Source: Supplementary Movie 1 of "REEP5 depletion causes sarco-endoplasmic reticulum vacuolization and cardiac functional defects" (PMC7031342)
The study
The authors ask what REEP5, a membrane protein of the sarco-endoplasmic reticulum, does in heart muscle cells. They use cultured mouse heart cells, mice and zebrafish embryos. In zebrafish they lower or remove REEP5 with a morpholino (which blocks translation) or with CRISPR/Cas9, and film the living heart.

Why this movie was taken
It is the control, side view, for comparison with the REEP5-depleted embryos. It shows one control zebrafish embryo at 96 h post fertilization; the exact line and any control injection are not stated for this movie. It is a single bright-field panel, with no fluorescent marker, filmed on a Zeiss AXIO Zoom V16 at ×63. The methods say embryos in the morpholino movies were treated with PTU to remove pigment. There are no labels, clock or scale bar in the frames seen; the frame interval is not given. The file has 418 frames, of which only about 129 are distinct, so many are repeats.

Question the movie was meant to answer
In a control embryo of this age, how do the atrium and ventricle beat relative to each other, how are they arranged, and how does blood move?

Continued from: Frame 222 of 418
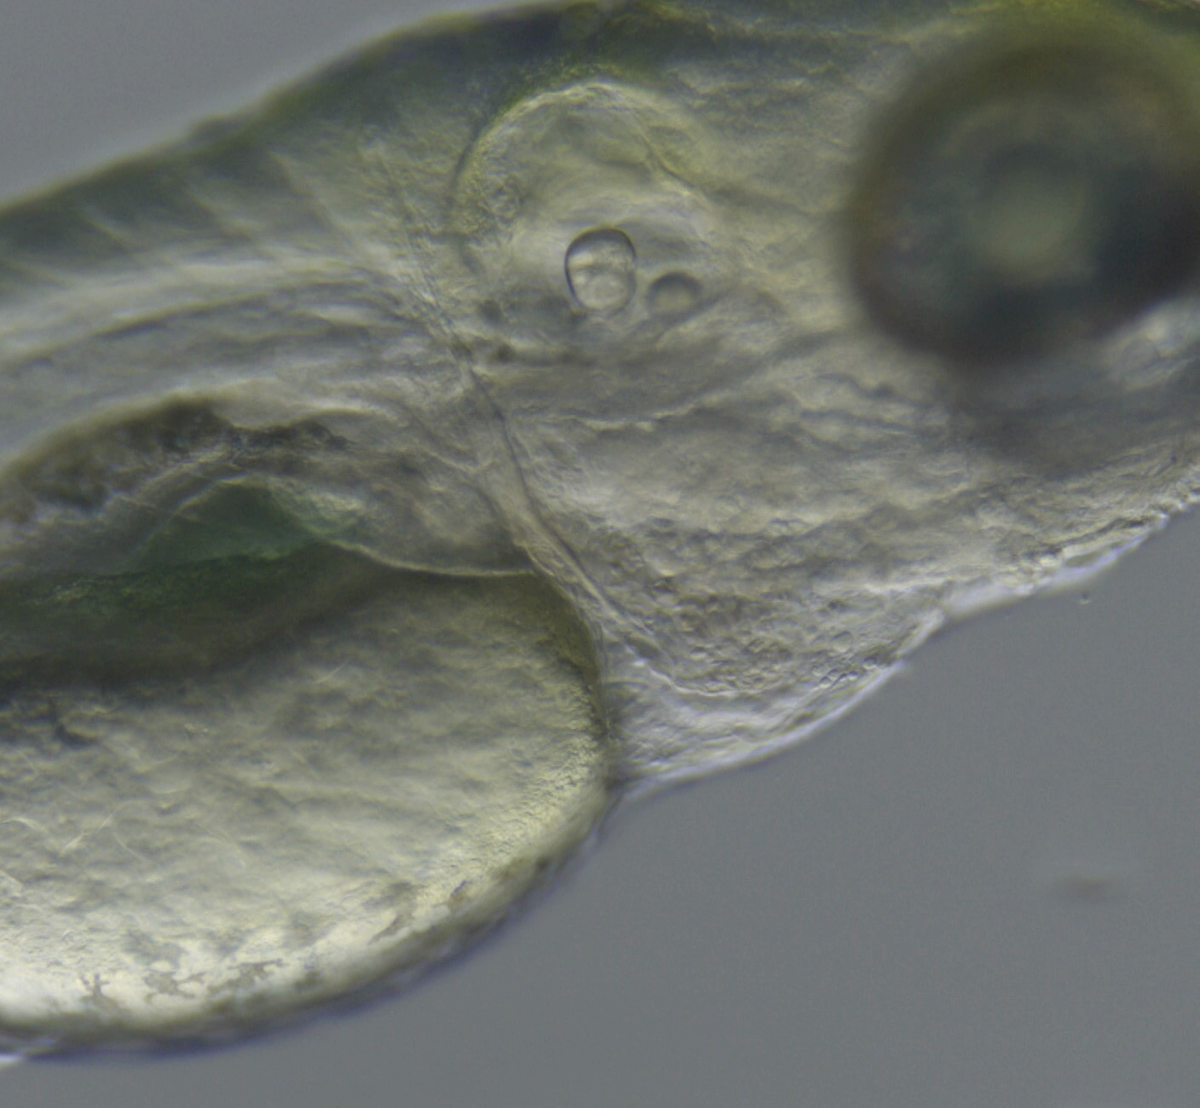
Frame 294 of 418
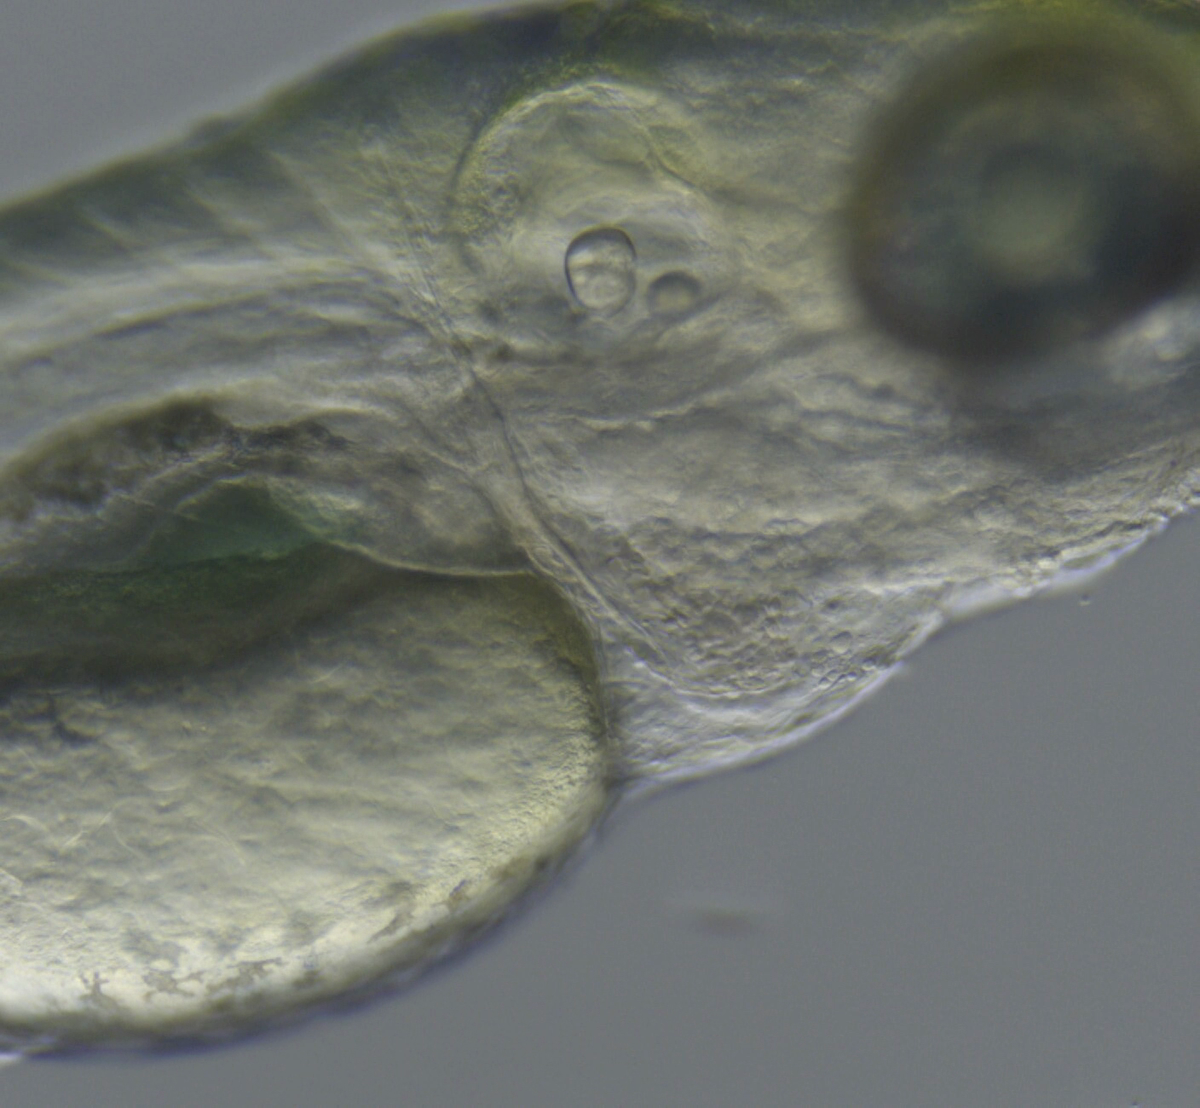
The heart is still working at the same steady level: about five beats later the probable atrium fills to almost the same border, with dense granules behind it and a narrow pericardial space. A constant filled size shows repeatable filling; normal calcium reuptake is only inferred from it.

The latest contraction is one of the clearest. The chamber pulls well away from the ventral body wall and gathers into a compact, grey wedge beside the lower cleithrum, with a sharp curved wall. Outside this wall, in the space just vacated, lies a faintly tinted, granular area reaching the body wall. This is probably the ventricle filled with blood: it lies more ventrally than the squeezed chamber, and it expands in every beat as that chamber empties. An atrium filling beneath a contracting ventricle would look partly similar, but a ventricle would not be expected to shorten toward the venous side, away from its outlet.

As the first chamber relaxes, the ventral tint fades, and the border returns with tinted granules, probably incoming red cells, before the chamber becomes evenly packed. Alternation of two blood-filled compartments is therefore well supported; their names are still an inference.

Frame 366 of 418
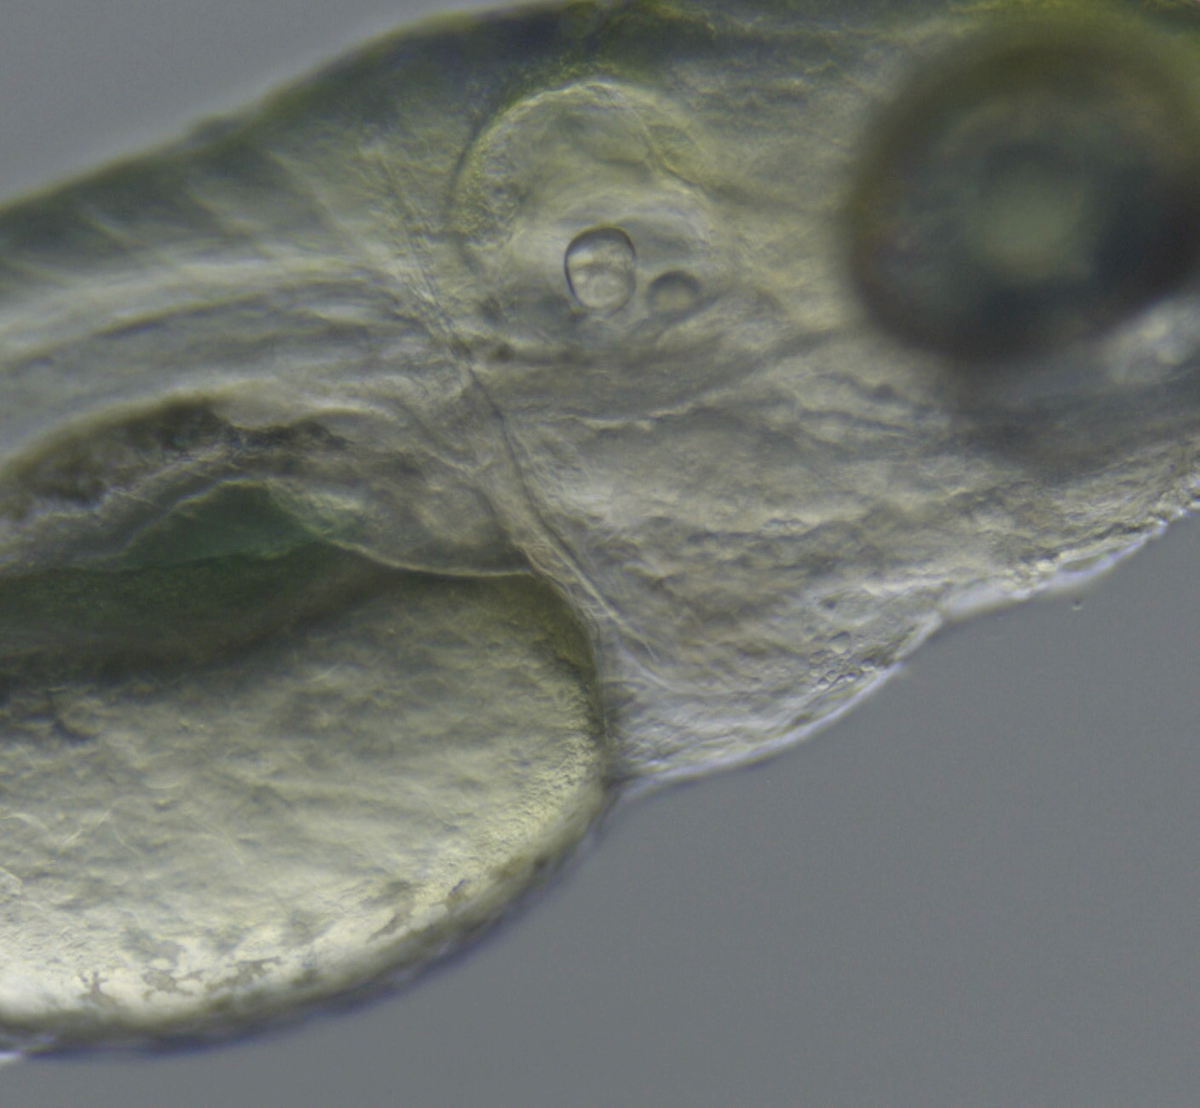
The probable atrium is beginning to contract again in this frame, and its working state has not changed: just before this it had filled to nearly the same curved border and granular packing as many beats earlier. The border has now softened and faded while the granules smear into a smooth, tinted patch near the cleithrum, which is blood still inside the moving chamber. The space between the border and the ventral body wall is clear and bright, so the ventricle that probably lies there has not yet filled. Yolk, otoliths and the rounded body-wall cells stay put. The pericardial space shows no swelling, so filling and emptying probably remain balanced.

In the preceding beat the chamber was again drawn up toward the lower cleithrum while tinted granules occupied the space ventral to it, and then the border returned as that tint withdrew. The same order has held through about five more beats, one filling of the ventral compartment for each emptying of the dorsal one, as a one-to-one rhythm requires. The valve and the outflow to the bulbus are still not visible.

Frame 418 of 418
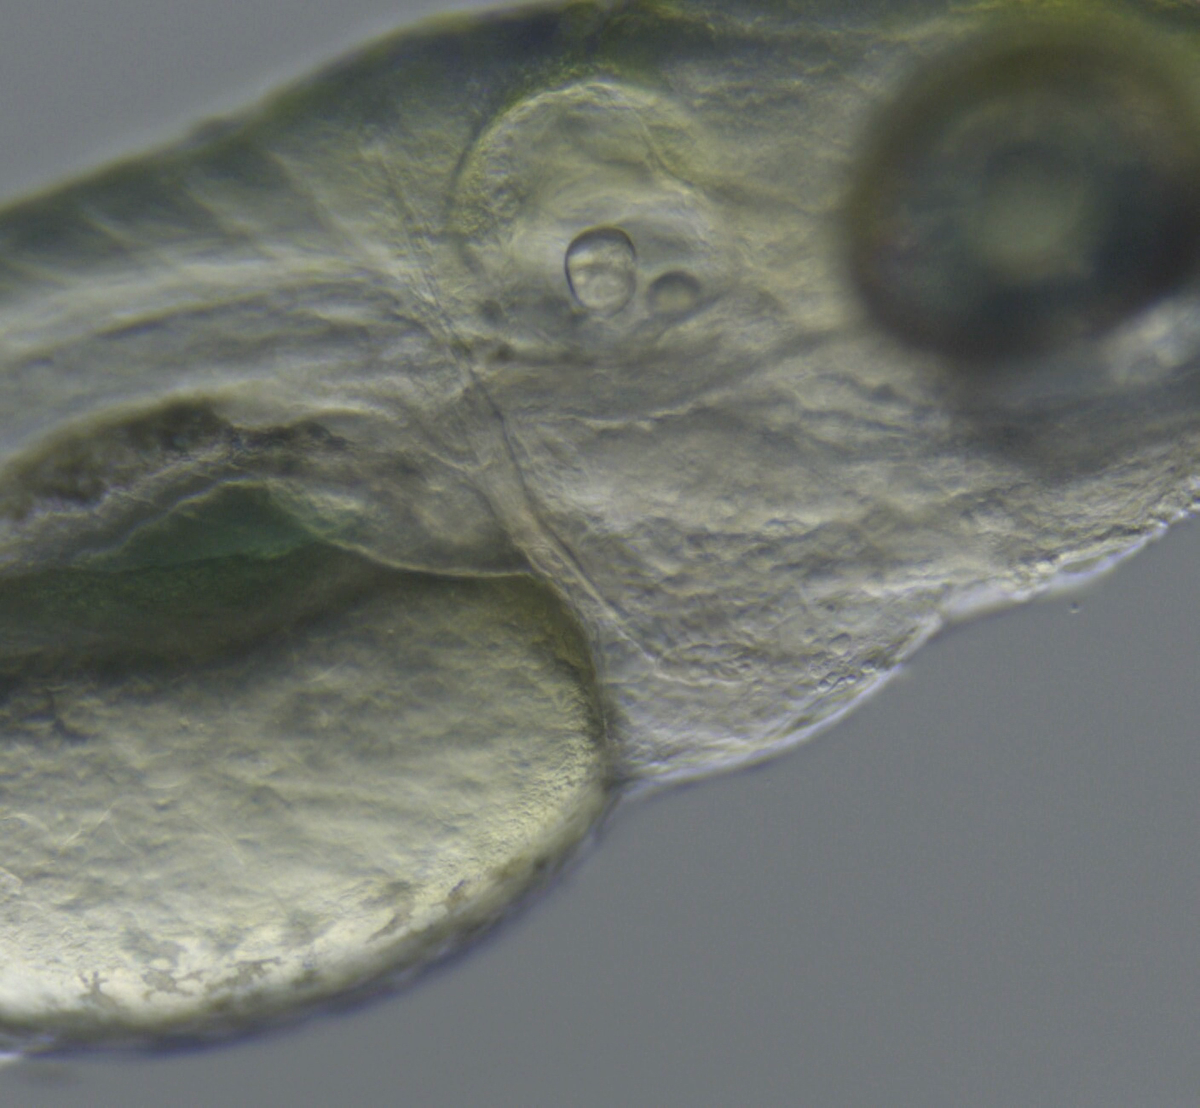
The probable atrium is relaxing and refilling as the movie ends, repeating the cycle seen throughout. In this last beat it was full, its border sharp and its granules dense. The border then left its place, the chamber smeared into a streaked wedge near the cleithrum, and faintly tinted contents spread ventral to it toward the body wall, as expected when the atrium shortens and fills the ventricle. Now the border has returned about four fifths of the way to its full position. Small rounded bodies lie along it, possibly blood cells or folds of the inner wall, while the centre is only loosely granular and some tint remains ventral to it. The wall has again returned before dense packing, which would fit continued venous filling, though tissue coming back into focus could look alike.

The pericardial space is still narrow, so this control keeps a regular beat without visible swelling. The two compartments alternate to the last beat. Their naming as atrium and ventricle comes from position and from the direction of contraction, and the blood's route through valve and bulbus rests on other work.

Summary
The heart pumps by repeated, alternating filling of two blood-filled compartments. From other work, excitation starts at the venous pole and reaches the ventricle after a delay, so atrium and ventricle contract and relax alternately (PMC8771564), with calcium release and reuptake by the sarcoplasmic reticulum driving each beat. Here a thin-bordered chamber, probably the atrium, is full at frames 1, 11, 83, 155, 222 and 294, with dense, tinted granules. It starts to contract at frames 16 and 366, and at frames 145 and 284 it is squeezed into a compact wedge against the lower cleithrum. Whenever it is squeezed, tinted contents fill the space ventral to it, almost to the body wall; this is probably the ventricle. At frame 418 the atrial border is about four fifths of the way back, so the heart ends while that chamber refills.

About 30 beats appear, with about three distinct images each. The filled size and narrow pericardial space barely change, so there is no sign of dilation or fluid build-up. Heart rate cannot be given without a frame interval, and sampling this sparse could also hide a faster beat.

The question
The movie answers this in large part. The two compartments alternate one to one: blood tint in the dorsal chamber and in the ventral space rise and fall in opposite phase, about half a cycle apart, throughout the movie. When images from successive beats are placed in order within one beat, taking the slower of the possible rates, the dorsal chamber empties in about the first sixth of the cycle, and the ventral compartment fills at the same time. The ventral one stays full for about another sixth, then withdraws more slowly as the dorsal chamber refills.

The arrangement fits an atrium lying dorsally and toward the yolk with the ventricle ventral to it. The dorsal chamber shortens toward the venous side, and the ventral one fills mainly as it contracts, as expected where atrial contraction is the main determinant of ventricular filling (PMC8771564). The chambers overlap in this view, however, and without a marker the opposite naming cannot be excluded. Blood movement is inferred from tint and granules. No valve, bulbus or single cell can be followed, so backflow cannot be excluded.

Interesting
The lower jaw descends gradually and then nearly levels off, while the eye and ear rise slightly and the ventral body wall sinks a little. Since the eye moves the other way, head tilt alone cannot explain it, and the mouth floor is probably dropping. Jaw muscle tone may be changing, perhaps under anaesthetic. I am fairly sure of the movement but unsure of the cause. Tracking jaw joints at different anaesthetic doses would test it.

The atrial border returns before the contents become densely packed. The wall may relax and be drawn out first, perhaps helped by the shrinking ventricle, with venous blood packing the chamber afterwards. Confidence is moderate for the order and low for the cause, because tissue returning to focus could mimic it. High-speed light-sheet imaging with labelled muscle and red cells would separate these.

Small rounded cells beside the ventral wall stay put during each beat and drift only with the body wall. They could be skin cells, pericardial cells or epicardial precursors. I am confident that they are not circulating, but their identity is a guess. Imaging tcf21 or wt1 reporters together with skin and ionocyte markers would identify them.

